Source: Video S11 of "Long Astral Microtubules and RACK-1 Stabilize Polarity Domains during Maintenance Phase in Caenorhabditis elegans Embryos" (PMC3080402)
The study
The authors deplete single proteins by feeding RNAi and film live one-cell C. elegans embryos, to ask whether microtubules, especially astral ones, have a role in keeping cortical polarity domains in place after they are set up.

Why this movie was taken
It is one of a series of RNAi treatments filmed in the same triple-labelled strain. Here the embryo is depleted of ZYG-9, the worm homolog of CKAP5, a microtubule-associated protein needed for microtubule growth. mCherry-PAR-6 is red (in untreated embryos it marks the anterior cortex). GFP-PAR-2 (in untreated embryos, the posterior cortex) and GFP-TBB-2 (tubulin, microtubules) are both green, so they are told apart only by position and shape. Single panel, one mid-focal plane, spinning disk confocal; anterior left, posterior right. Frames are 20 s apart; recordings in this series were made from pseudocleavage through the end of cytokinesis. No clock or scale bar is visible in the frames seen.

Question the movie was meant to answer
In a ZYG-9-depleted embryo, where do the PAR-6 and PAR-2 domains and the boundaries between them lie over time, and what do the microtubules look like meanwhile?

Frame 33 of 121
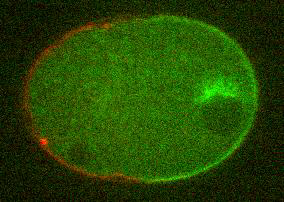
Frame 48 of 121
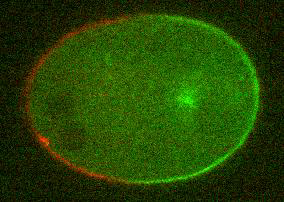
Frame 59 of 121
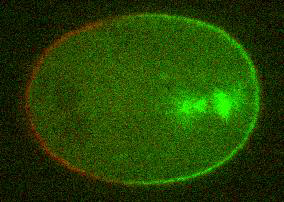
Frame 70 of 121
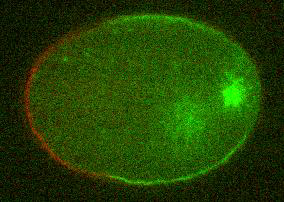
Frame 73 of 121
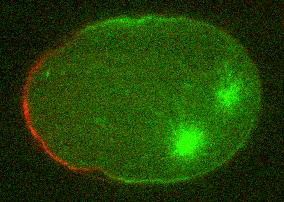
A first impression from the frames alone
Boundaries creep anteriorly before any cytokinetic furrow, then speed up around anaphase. Seen: PAR-6 retreats and PAR-2 advances from near mid-embryo at frame 33 to roughly a third of embryo length from the anterior end at frame 70, while the cortex is nearly smooth. PAR-6 brightens at the anterior end late in this period, so bleaching alone is unlikely. Inference: maintenance-phase position is lost in two steps, a slow drift (possible change in PAR balance) and a faster phase (possible flow). This bears directly on the study's question.

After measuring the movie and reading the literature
Worm egg's polarity borders run forward before furrowing
In one worm embryo with shortened microtubules, the border between its front and back polarity proteins stays near the middle until a few minutes after the sperm nucleus breaks down, then runs toward the front as the small rear spindle elongates, probably carried by the contractile cortex, although that cause was not tested directly here.

Two limits come first. There is one zyg-9 embryo, and no movie carries a myosin marker, so the cause of the movement is inferred.

In a normal one-cell worm embryo the anterior PAR-6 and posterior PAR-2 domains meet near mid-length until division. In this ZYG-9-depleted embryo (1 of 1) both borders end well forward: PAR-2 goes from about 0.50 of embryo length at frame 32 to 0.30-0.33 at frame 71, and PAR-6 from about 0.5 to 0.24-0.31 at frame 68. A second edge definition agrees, and embryo outline is stable. The observation is real.

The "steady creep" is not what happens. Until frame 41 the two sides move in opposite directions. The equal-signal point moves only 88 to 84 degrees between frames 32 and 56, within the control's wander. PAR-6 alone retreats early, and the dnc-2 embryo, called stable, does the same (88 to 62 degrees); control, rack-1 and rab-11 do not. Anterior PAR-6 does not become denser then, so the early cause is open.

Later, PAR-2 advance accelerates at frame 58-63, after paternal nuclear breakdown at about 50 and around the start of pole separation. PAR-6 shows no matching acceleration. Both sides run forward in 1 of 5 measured movies, this one. Anterior PAR-6 density doubles, whereas it falls in control; and in frames 65-75 texture well inside the PAR-2 domain moves anteriorly above a shuffled null. These support flow. Against it, texture gives no such motion at frames 58-66 or for PAR-6, total PAR-2 falls, and posterior PAR-2 clearing also occurs in control. A shallow furrow notch from frame 66-67 overlaps the interval in which motion is detected. I put flow at about 75%.

The source paper prints the endpoint (Fig. 4O) and mentions the anterior furrow at the PAR border, but measures only border tilt at nuclear breakdown (Fig. 5, Table 1). The nearest opened paper, PMC9799973, already reports enhanced anterior myosin flow and an ectopic anterior furrow after ZYG-9 loss. What is left is the PAR time course in one embryo.

So the observation stands, the flow reading of the fast phase is likely but untested, and the slow drift is weak and not specific to this depletion. The useful remainder is a caution: dnc-2, used to exclude spindle position, shows a similar PAR-6 retreat in its single movie. Several embryos with a myosin marker, scored for mean position as well as tilt, would decide it.

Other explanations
1. Two-step loss with a clean slow drift (first reader), about 20%. For: PAR-6 mean 88 to 68 deg before anaphase, repeated with half-max edges (93 to 71). Against: PAR-2 half-max mean only 91 to 85 in the same span; crossing nearly flat; no PAR-6 speed-up.
2. Bleaching or display scaling: under 5% for the late phase, ~20% for the early PAR-6 retreat. For: mCherry is dim and summed PAR-6 falls in control too (3,499 to 2,394) as well as in zyg-9 (4,276 to 2,936). Against: over the same stage the control PAR-6 half-max edge does not retreat (75 to 82 deg), and PAR-6 rebounds late in zyg-9.
3. Focal drift or embryo rotation, ~10% for the early tilt. For: opposite movement of the two sides at fr 32-41. Against: stable outline, anterior nuclei in view to about fr 59.
4. Short astral microtubules as the specific cause of the early retreat (the paper's frame), ~20%. Against: dnc-2, with normal asters and called stable, shows PAR-6 88 to 62 deg (half-max); rack-1 and rab-11, with short asters, show no comparable forward shift. n=1 each.
5. Late PAR turnover without flow, ~15%. For: PAR-2 total falls and texture is null at fr 58-66. Against: PAR-6 density doubles; PAR-2 texture moves in fr 65-75.
6. Pull by the anterior furrow itself, ~15% for fr 66 on. The PAR-2 break (58-63.5) precedes visible indentation, but the two overlap by 66-70, which is exactly where the moving texture is detected. Rivals overlap, so figures need not sum to 100.

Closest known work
PMC9799973 (opened) is nearest. Same: ZYG-9 loss, anaphase, anterior direction, expanded posterior zone (of ECT-2 depletion), enhanced myosin flow, ectopic anterior furrow; DHC-1 depletion also enhances ECT-2 asymmetry. Differs: ECT-2 and NMY-2, not PAR-2/PAR-6 borders, in the passages read. Left as new: only the time course of both PAR borders in one zyg-9 embryo, and the unequal early PAR-6 retreat.
PMC7401816 (passages opened): aster-to-cortex distance sets cortical myosin flow; not a zyg-9 PAR study in the passages read.
PMC3080402 (source, opened): tilt at NEBD, plus its citation of flow-driven border repositioning (ref. 45). That primary paper was not found in two searches and is known only through the citation; Werner et al. 2007 likewise only as cited in PMC9799973.

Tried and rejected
- One smooth slow drift from fr 33: rejected; top PAR-2 edge goes backward to fr 41 and the crossing is nearly flat to fr 56.
- Speed-up in both proteins: only PAR-2 and the crossing show it.
- Posterior-pole PAR-2 clearing as evidence for a zyg-9-specific flow: dropped, since control and rack-1 show it too.
- First texture correlation included the moving edge; redone with edges excluded, jackknife and shuffled null. Passes only for PAR-2 in fr 65-75 (anteriorward); top PAR-2 gives -5 at fr 32-41 (0.42 vs null 0.35) while its edge moves the other way, and a weak -1 at fr 41-50, so early values are not trusted.
- tbb-2: touches neighbours; outline segmentation not attempted, judged by eye. Bottom border moves forward at fr ~56-74, top barely.
- dnc-2 late edges: sides go opposite ways (top 96-120 deg, PAR-6 bottom 34 then lost), so its mean is not used after +12 frames.
- Not tested: zen-4 (S13; five-movie limit used), myosin, more zyg-9 embryos.

